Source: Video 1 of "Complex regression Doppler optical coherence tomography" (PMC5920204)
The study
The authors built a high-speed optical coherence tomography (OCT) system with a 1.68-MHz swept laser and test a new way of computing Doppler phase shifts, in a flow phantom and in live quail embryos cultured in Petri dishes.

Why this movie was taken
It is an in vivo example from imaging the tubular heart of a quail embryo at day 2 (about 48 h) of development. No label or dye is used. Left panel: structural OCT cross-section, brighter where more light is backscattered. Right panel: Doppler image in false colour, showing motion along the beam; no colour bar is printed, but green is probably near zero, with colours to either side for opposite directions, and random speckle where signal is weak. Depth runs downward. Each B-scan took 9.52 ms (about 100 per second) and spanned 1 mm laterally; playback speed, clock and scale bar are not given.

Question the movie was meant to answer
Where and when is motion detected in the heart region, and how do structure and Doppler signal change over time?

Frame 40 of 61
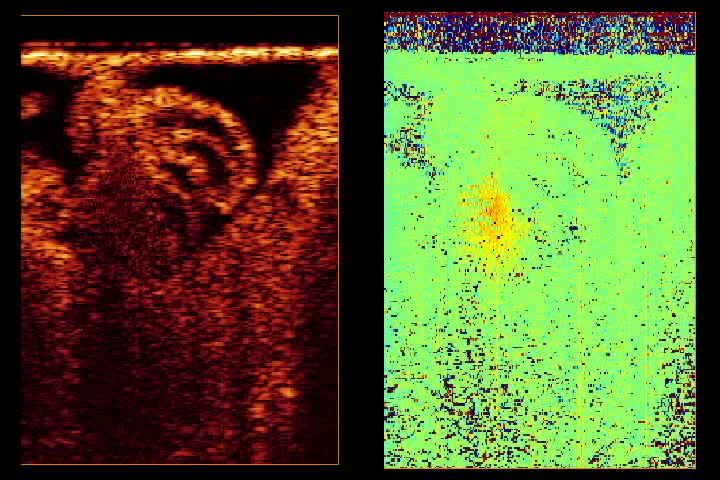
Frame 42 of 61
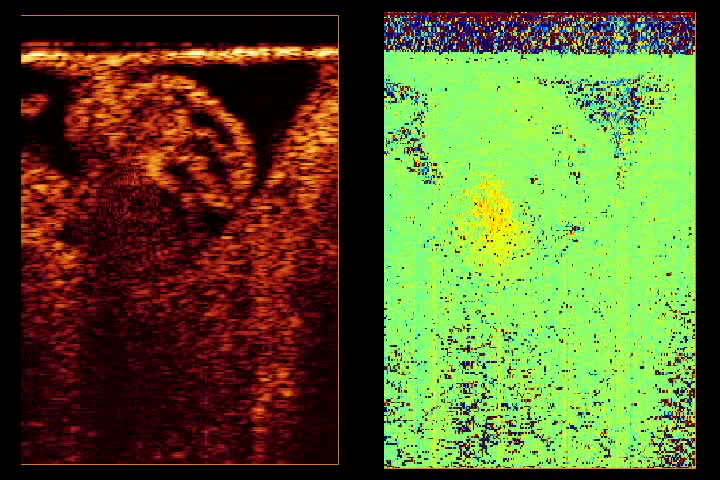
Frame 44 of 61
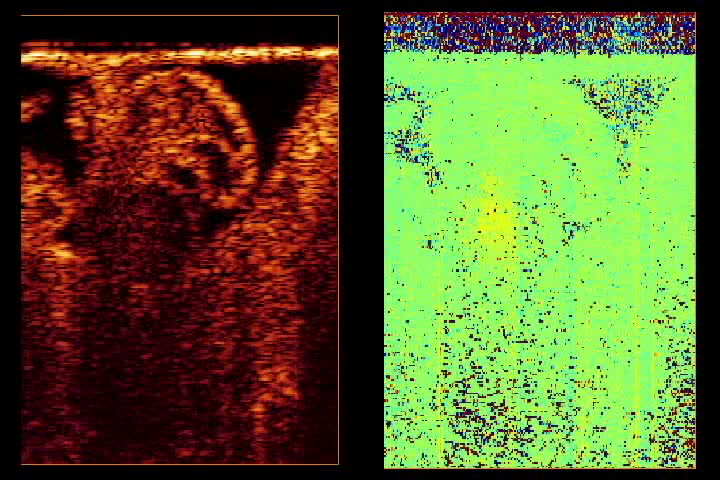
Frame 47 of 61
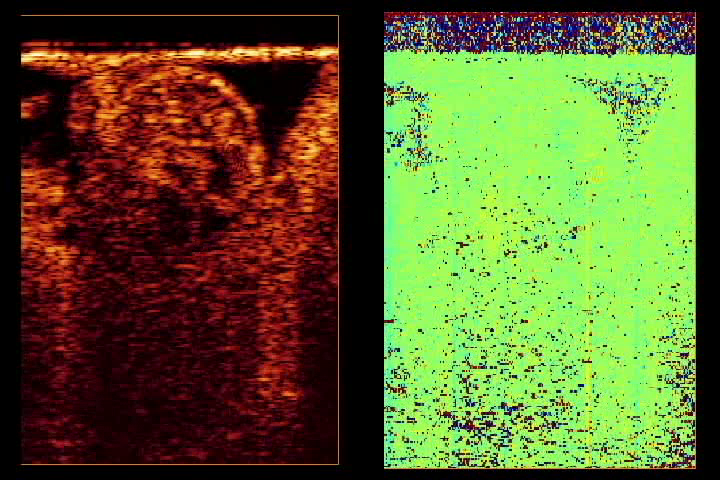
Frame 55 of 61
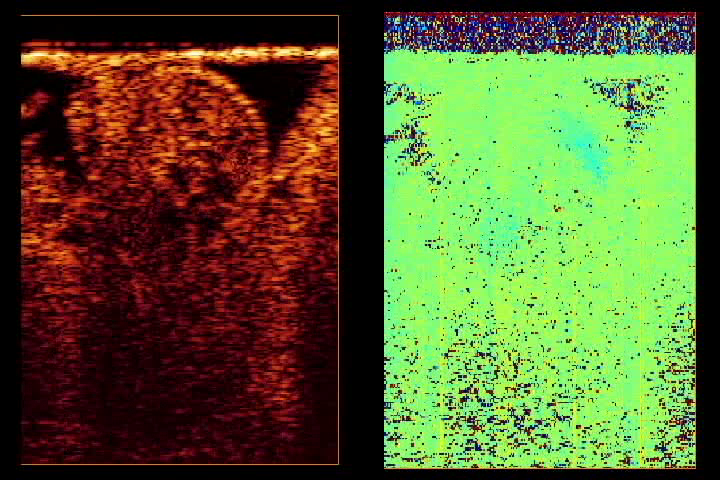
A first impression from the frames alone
A weak forward-then-reverse movement in the flank suggests reflux or elastic rebound late in filling. Seen: as the tube refills, a faint flank shift of ejection sign appears (frames 17-19 and 44-45), followed by a small shift of opposite sign (frames 21-23 and 47-50) that fades before the next beat. At frame 47 fine streaked speckle sits low on the flank at the second phase. The sequence occurs in both complete refills, so noise is unlikely. Inference: blood may first enter from the crest side, then a little may return from the downstream side to fill the last closed part of the flank. Late wall expansion or a rebound of displaced jelly could give the same signs.

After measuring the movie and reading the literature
Brief backward movement late in heart filling
In one two-day quail embryo, a weak movement opposite to the ejection direction appears in one limb of the looped heart tube late in filling, in both recorded refills (2 of 2), and it looks more like a small backward slosh of blood than wall motion, though its source was not tested.

What could not be tested comes first. There is no downstream section, so where the blood comes from is unknown; the inner wall could not be tracked; and speckle decorrelation, tried as a blood marker, failed, because it is low before, during and after the event.

A young heart tube without valves fills and ejects along one path. In this day-2 quail section, blood leaves down the right flank of the loop at each contraction. The first reader noticed that late in refilling this flank moves weakly in the ejection direction, then the other way.

The reverse phase is real in 2 of 2 complete refills, in one embryo. The flank rises to about +0.06 of the colour range in frames 21-25 and 47-52 and is flat in quiet frames. None of 356 shifted patches matches it in both beats, and a mask drawn on one beat finds it in the other. It sums to about 12% of the ejection signal there. The forward precursor is briefer than reported: one clear frame per refill, 19 and 46.

Which way is it? When the crest sinks its Doppler is negative, so the late signal is upward, against the outflow drawn in Fig. 7.

Is it wall or blood? The outer wall rises fastest four to five frames earlier, when the flank reads zero, and moves only about 3 pixels during the event. Across the flank the signal is shaped like a jet: it peaks on the same columns as the next early-ejection flow, within the scatter, and ends about 20 pixels short of the outer edge. That favours blood. Against this, it sits about 4 pixels outward of the late-ejection peak, and a dark, jelly-like layer lies beside it. The wall calibration also disagrees by 3-10 times between sinking and rising. Inner-wall or jelly rebound stays possible.

The best reading is a short backward movement of blood between inflow and ejection. Reflux from downstream is a little under even odds; out-of-plane filling would look the same. Video 2 does not show it (0 of 1), but its plane and age differ.

The source paper, a methods paper, gives a peak velocity and single frames and does not mention it. Retrograde flow in early hearts is well known. The nearest paper opened finds it in mouse ventricles at the start of opening or in late contraction, with forward flow only in the outflow tract. What is left is a modest timing detail in one quail heart. Imaging the next sections over many beats would decide it.

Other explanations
1. Blood filling the flank from another part of the loop, out of plane or swirling, not reflux (about 30%, counted as blood). For: one oblique 2D section; down/up pair at frames 19/46. Against: nothing decisive. Needs the next section: not available.
2. Endocardium or cardiac jelly rebounding inside the flank (about 18%). For: dark jelly-like layer beside the signal; inner layers untracked; small outward offset from the late jet. Against: jet-like profile on the early-ejection columns; about 25 px or more of displacement needed on a rough calibration.
3. Outer-wall or bulk motion (about 5%). Against: wrong phase, about 3 px; survives column and ring subtraction.
4. Noise, stripe or display artefact (about 2%). Against: 0 of 356 nulls, cross-beat mask test; duplicate frame 33 is outside both windows.
5. Squeeze-back by a contracting downstream segment: a possible mechanism for reflux, untested.

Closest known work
NEAREST: PMC7403774 (opened), Doppler OCT of E9.25 mouse hearts. Same: short retrograde flow at set wall phases in a valveless heart. Differs: mouse; right ventricle at the start of lumen opening, left ventricle in late contraction, outflow tract forward only. Left as new: only the late-filling timing in the outflow-side limb of one quail embryo.
Others opened, by keyword passages:
- PMC7712379: review, strong retrograde flows in E9.0 mouse including bulbus cordis; phase not matched.
- PMC4173643: quail OCT review, retrograde flow in normal avian hearts and more after ethanol; no phase-resolved trace of this limb in the passages read.
- PMC11346936: medaka, end-diastolic ventricle-to-atrium and late-systolic outflow reversal; similar phase, other site.
- PMC3402486: HH18 chick outflow tract, no significant backflow. A contrary case, later stage.
- PMC6463132: jelly recoil drives refilling; jelly occlusion prevents backflow.
- PMC9409458: review, pacing raises retrograde flow in quail.
- PMC11354783: searched for retrograde, regurgit, backflow, reflux; no match.

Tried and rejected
- Stripes and drift: removed by column-median and ring subtraction; signal stays.
- Outer-wall motion: wrong phase, too small.
- Speckle decorrelation as proof of blood: dropped. It is low before, during and after the reverse phase, and an interior crest patch is 0.27-0.30 outside ejection.
- Near-edge Doppler versus wall velocity: almost no relation on the flank (r = -0.07) and moderate at the crest (r = -0.55), so wall calibration is only rough.
- Block matching inside the flank: unreliable; the static control also jumped 12 px in two steps.
- Brightness from entering blood: falls slightly, 172 to 152; uninformative.
- Video 2: ring-referenced flank never exceeds +0.016, although the same measure shows its ejection strongly. A low flank ROI reads +0.01 to +0.04 against a neighbour at 0 to +0.023, with a small red strip beside the outflow. Not a repeat; different plane and age.
- Heart rate: 26 real frames would be about 0.25 s at 9.52 ms, but file timing is not stated.

